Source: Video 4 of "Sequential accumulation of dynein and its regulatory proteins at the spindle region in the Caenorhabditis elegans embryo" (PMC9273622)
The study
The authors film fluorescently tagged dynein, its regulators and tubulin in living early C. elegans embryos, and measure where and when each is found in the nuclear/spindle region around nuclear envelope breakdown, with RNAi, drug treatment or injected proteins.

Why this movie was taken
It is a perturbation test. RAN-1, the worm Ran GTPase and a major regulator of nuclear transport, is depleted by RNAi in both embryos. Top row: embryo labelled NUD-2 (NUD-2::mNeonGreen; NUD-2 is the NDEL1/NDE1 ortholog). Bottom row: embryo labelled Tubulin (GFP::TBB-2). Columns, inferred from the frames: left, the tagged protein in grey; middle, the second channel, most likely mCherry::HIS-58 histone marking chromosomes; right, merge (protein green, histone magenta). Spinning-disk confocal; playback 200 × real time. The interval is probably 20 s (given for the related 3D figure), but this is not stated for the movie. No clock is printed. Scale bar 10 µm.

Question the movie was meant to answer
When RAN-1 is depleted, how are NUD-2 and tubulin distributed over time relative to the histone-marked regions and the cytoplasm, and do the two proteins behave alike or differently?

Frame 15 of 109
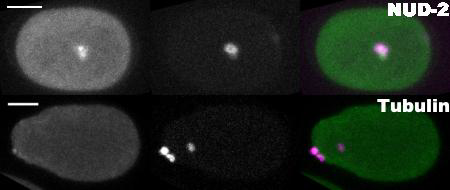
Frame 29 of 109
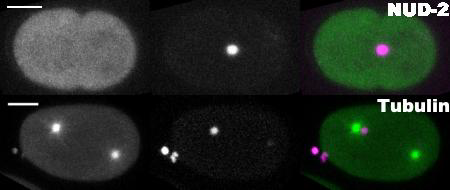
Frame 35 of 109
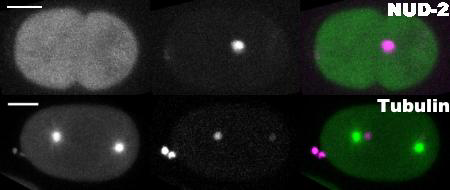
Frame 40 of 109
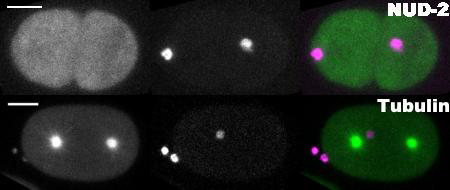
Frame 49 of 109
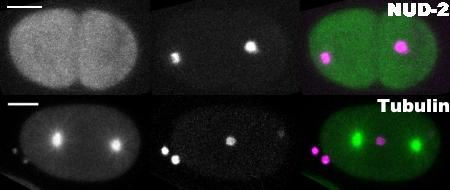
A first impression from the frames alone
Probable sperm chromatin stays dim in tagged histone while oocyte-derived chromatin and polar bodies stay bright. Frames: in the tubulin embryo the probable sperm chromatin is barely above noise at frames 28-35, 49-56, 68-75 and 88-99, when oocyte chromatin in the same plane is several times brighter. The NUD-2 embryo's posterior spot is similarly faint through about frame 35. Established: sperm chromatin must take up maternal histones after fertilization, and Ran drives nuclear import. Inference: RAN-1 loss may block maternal histone loading onto paternal chromatin, whereas oocyte chromatin and polar bodies were loaded before depletion mattered. The two genomes would then become biochemically unequal, which could also affect kinetochore competence. Defocus is the main alternative, though the dimness recurs at many positions.

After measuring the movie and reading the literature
Dim tagged histone on sperm DNA without Ran
In one of two filmed worm embryos lacking the nuclear-transport protein Ran, the probable sperm DNA shows less fluorescent histone than the egg's DNA in every frame where both were measured, but focus, early-stage compaction and failed histone loading cannot be told apart.

The tests that would settle this cannot be run here: no z-stack, no DNA stain, no control of condensed sperm at meiosis II, and only one of two embryos is informative.

After fertilization compact sperm chromatin takes up histones supplied by the egg; in normal worms maternal H3.3 enters both pronuclei as soon as they form and joins paternal chromatin (PMC1484599). Losing Ran, which drives nuclear import, might therefore starve the sperm genome while egg chromosomes, already loaded, stay bright.

What is seen: in the tubulin embryo a posterior histone spot was detected in 70 of 109 frames, above noise. Its integrated signal was below half of the oocyte chromatin's in 70 of 70 frames, and reached one third in only 4. At bright passes, frames 8, 50 and 88, it was 0.38, 0.28 and 0.24. The faint static spot in the NUD-2 embryo cannot be called sperm chromatin.

Focus matters. Oocyte chromatin sank as low at frame 42; the sperm spot jumped from 41 to 101 grey levels in one interval and was missing in 39 frames. I therefore compared best passes. This embryo gives about 0.26; untreated Movie S1 embryos give 0.93, 0.74, 0.91 and 0.98, with LIN-5 unusable, and no control panel that returned a value was below 0.51. That favours a real deficit. Against it, a nocodazole-treated DHC-1 embryo with Ran intact shows same-frame ratios mostly 0.24-0.5, so a dim sperm nucleus is not unique to Ran loss. Identity is also inferred: the spot lies within about 5 um of the brightest posterior tubulin signal in 36 of 63 frames.

Surplus egg DNA is not favoured, because the returning polar body matches oocyte chromatin. But the film begins as the second polar body separates, so early dimness may be normal; only its persistence is unexpected. A pie-1-driven tag may also start low in sperm.

The paper does not mention the inequality in the passages read. Fig. S7c shows the faint spot unmarked, and its plots follow the brighter chromatin. S7 is called a maximum projection, yet the spot and posterior centrosome vanish at times in the film.

Commitment: real deficit of at least two-fold in this one embryo, 60%; failed import or loading of maternal histone as the cause, 30% and untested. Failure to decondense or replicate would look alike. Kinetochore effects are speculation. Selective paternal assembly failure is known in flies (PMC2041997, abstract only), and older worm Ran papers could not be opened.

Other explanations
1. Focus or limited depth explains nearly all: 0.3. For: oocyte falls as low at f42, spot missing in 39 of 109 frames, jump f49-50, control ratios swing below 0.5 and far above 1 when one nucleus leaves the plane. Against: never reaches half of oocyte in 70 frames despite several sharp maxima. S7 legends say maximum projection, but the spot and posterior centrosome vanish in the film, so full depth coverage is not shown.
2. Ordinary condensed sperm chromatin retained by stalled development, with no specific loading block: 0.25, overlapping the best explanation. For: the film starts as the second polar body is separating; no stage-matched control. Against: still dim at f88-99, about half an hour later if 20 s per frame, through centrosome cycles.
3. Transgene bias: the histone tag is pie-1 driven, so sperm may deliver little tag (inference). Explains a dim start; persistence still needs a failure to take up maternal histone.
4. Oocyte DNA excess after failed meiosis: 0.1; polar-body brightness argues against it.
5. Spot is not sperm chromatin: 0.15 in the tubulin embryo (near the posterior tubulin signal in only 36 of 63 frames; green signal coincides at f8-9, +14-15); about 0.5 in the NUD-2 embryo.

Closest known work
Nearest opened: PMC1484599 (passages). Same: maternal tagged histone (HIS-72::GFP, H3.3) enters both pronuclei as soon as they form and joins paternal chromatin in C. elegans. Differs: unperturbed, H3.3 not H2B. Left as new: a possible failure of this on the sperm side when RAN-1 is depleted, seen in 1 embryo.
PMC4191889 (passages opened): sperm and oocyte chromatin carry different histone variants in normal one-cell embryos and paternal H2A may be exchanged. Same: parental inequality. Differs: fixed, no Ran depletion.
PMC2041997 (abstract only): fly HIRA is essential to assemble paternal chromatin. Same kind of selective paternal failure; other gene and animal.
PMC8450102 (title and abstract only): CENP-A deposition on artificial chromosomes in worm embryos; only relevant to the kinetochore idea.
Older worm Ran RNAi papers cited as refs 9-11 could not be reached by search and one guessed id was not in the open collection; an earlier remark there is not excluded.

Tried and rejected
NUD-2 embryo as a replicate: rejected. Pure noise: rejected. "Three equal ceilings" as strong proof of best focus: weakened, since lesser maxima of 81 and 68 also occur. Calling the untreated controls simply equal: corrected; DNC-1 best pass is 0.74 and same-frame values reach 0.39. Control panels not usable: S1 LIN-5 and S3 70k have one nucleus out of plane or another object picked; S3 40k has its oocyte nucleus out of plane early; S2 LIS-1 and NUD-2 are nocodazole; S2 DHC-1, DNC-1, LIN-5 and S5 Full returned no best-pass value. S2 DHC-1 counts against specificity, with several oocyte-side nuclei as a confounder. Kinetochore competence: no evidence. Near-duplicate consecutive frames: none flagged.

